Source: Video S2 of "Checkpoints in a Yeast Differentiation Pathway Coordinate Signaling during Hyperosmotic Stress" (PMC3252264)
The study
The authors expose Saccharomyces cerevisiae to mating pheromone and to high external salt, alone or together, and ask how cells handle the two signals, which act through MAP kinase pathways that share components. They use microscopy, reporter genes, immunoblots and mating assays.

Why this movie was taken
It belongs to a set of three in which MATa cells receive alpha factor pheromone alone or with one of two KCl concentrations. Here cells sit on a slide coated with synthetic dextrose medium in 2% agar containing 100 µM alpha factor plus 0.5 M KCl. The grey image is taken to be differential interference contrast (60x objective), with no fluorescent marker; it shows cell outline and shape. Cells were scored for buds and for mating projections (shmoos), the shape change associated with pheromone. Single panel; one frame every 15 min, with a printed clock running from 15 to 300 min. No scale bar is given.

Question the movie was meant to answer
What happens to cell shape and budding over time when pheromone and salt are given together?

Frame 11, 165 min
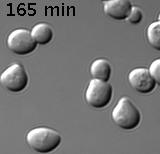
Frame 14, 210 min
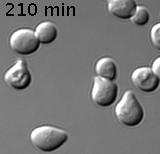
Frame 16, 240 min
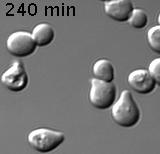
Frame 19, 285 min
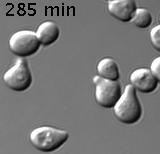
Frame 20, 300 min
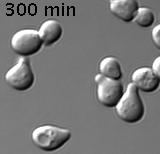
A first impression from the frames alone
Two projecting cells abruptly coarsen and shrink slightly hours after osmotic recovery, then recover or partly recover. Seen: each cell is smooth in one frame and coarse, slightly smaller and highly textured in the next, long after the early size recovery. The left-hand cell is smooth again by 270 min and wider by 285 min. The bottom cell's texture resolves into a large rounded compartment by 300 min. The onsets differ by about 30 min, so no field-wide change in medium or focus explains both. Known: vacuoles fragment and cells shrink when water is lost, and pheromone-driven morphogenesis can activate the cell wall integrity pathway and alter glycerol retention through Fps1. Inference: wall loosening at the projection may make a salt-adapted cell lose glycerol or turgor, giving a second, cell-autonomous osmotic episode followed by readaptation. The notes say similar brief coarsening occurs with pheromone alone, so salt may lengthen the episode rather than cause it.

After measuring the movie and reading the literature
Pheromone-treated yeast cells suddenly shrink, then re-swell
Hours into mating-pheromone treatment, a few yeast cells suddenly turn coarse inside, at least some of them also shrinking slightly, and most then recover, one cell at a time, in one film with added salt and in one without.

What cannot be tested comes first. No film lacks pheromone, and none labels volume, vacuoles, glycerol or Hog1. Cause is therefore open.

What is seen is sound. In the pheromone-plus-0.5 M KCl film, two of eight followed cells are smooth for hours and then coarse within one 15-min step. The left cell is coarse from 210 to 255 min and nearly smooth from 270 min. The bottom cell turns at 240 min, and its grains give way to a large round compartment by 300 min. Internal contrast roughly triples in both. Neighbours in the same frames do not change.

Both cells also shrink. With an outline that ignores contrast, the bottom cell loses 5.6% of its diameter in one step and the left cell 6.4% in two; both regain size within about 30-45 min. Isolated control cells lose at most 2.1% in a step; the left cell itself once dipped 3.3% while smooth. One test disagreed: registering a ring around each cell found no shrinkage. That ring includes the altered interior, so I trust it less, but it is evidence against.

The event is not peculiar to salt. With pheromone alone, four of eleven cells coarsen, three for a single frame. Shrinkage is clear in one, mixed in another and not shown in two. In 0.75 M KCl none of six does so by eye. Three of the six coarse cells have no long projection. Episodes look longer in 0.5 M KCl, but this is two cells against three in single fields.

A brief, reversible loss of water by one cell at a time is the best reading for the two salt-treated cells. One published route is that wall remodelling during projection growth opens Fps1 and releases glycerol, chiefly in salt-adapted cells (PMC6181916). Another is a short-lived gap that reseals; shrinking and re-swelling of this kind was seen in fig2 mutant mating pairs (PMC12363806). These films cannot choose, and vacuole rearrangement without volume loss remains possible, especially without salt.

The source paper does not report it. Figure 1B scores shmoos and buds and stops at 180 min; one coarse cell appears unmarked in its 120-min pheromone-only still. What remains new is the episode in cells without a partner. Minute-scale stacks with vacuole, volume, Hog1 and leak markers, pheromone-free controls, and fps1 and slt2 mutants would decide it.

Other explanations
1. Focus, drift or field-wide change (under 5%): single plane is for it; against, neighbours unchanged, onsets 30 min apart in S2 and from 120 to 300 min in S1.
2. Vacuole fragmentation or fusion at constant volume (about 20% for S2, more for S1): for, texture is the largest signal, two S1 cells show no shrinkage and the ring test gave no shrinkage in S2; against, contrast-normalised diameters in both S2 cells and the right round S1 cell. Tilting in z could mimic some width loss.
3. Death or lysis (under 10% for cells that recover): against, left S2 cell and three S1 cells become smooth again. Bottom S2 cell (size regained, texture not) and right round S1 cell are cut off, so later death is open. The paper reports about 6% methylene-blue-positive cells after 2 h with KCl at other doses.
4. Contact or fusion with a neighbour (under 10%): against, bottom cell is isolated and the left cell coarsens before its tip visibly meets the bud; for, all four S1 cells touch neighbours.
5. Light or drying damage (about 10%): for, late timing and no pheromone-free control; against, recovery and 0 of 6 in S3 on the same schedule.

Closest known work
PMC12363806 (opened), nearest by appearance: in fig2 x fig2 mating pairs some cells shrink and re-swell in bright field, read as partial loss of cytoplasm through transient wall gaps. Same: visible shrinkage and recovery in the mating program. Differs: mutants, paired cells at transient fusion, no salt.
PMC6181916 (opened), nearest by mechanism: states from earlier work (Baltanas 2013, Sci Signal) that projection formation activates Slt2, opens Fps1, releases glycerol, lowers turgor and activates Hog1, especially in salt-adapted cells. Same: the mechanism the finding proposes. Differs: the passages read show no abrupt single-cell shrinkage with recovery. Baltanas 2013 was not available (a guessed id failed) and may hold volume data.
PMC5790295 (opened): wall piercing and lysis in pheromone-treated cells, weakened wall.
PMC9282455, PMC3562189 (abstracts only): vacuole fission, in the first under hypertonic stress.
PMC9428294 (opened): searched for pheromone and mating; no relevant passage.
Left as new: the episode in partnerless pheromone-treated cells, its recovery, and its unsynchronised timing.

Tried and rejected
DIC phase integral: a control drifted from 234 to 360, discarded. Line-profile widths: too noisy in S2. Ring registration: no shrinkage in S2, reported as contrary but contaminated by texture; among 158 non-event steps its SD was 0.027 and 2.5% were at or below 0.95. Outline diameters failed for the two S1 cells tried because their masks merged with neighbours, so that test is missing for S1. Texture threshold of 1.8x median: catches both S2 cells and two of four S1 cells; misses the small left (1.5x) and lower-right (1.4x) S1 cells, and S3 cells also reach 1.4-1.7x. So the detector's silence in S3 is not enough; by eye S3 has only one small bright spot at f17, not a coarse cell. False flags: left large S1 cell f19 (spot), S1 lower-mid bud f1-3 (edge). Rejected: projection or salt as requirement; salt prolonging the episode as an established result.

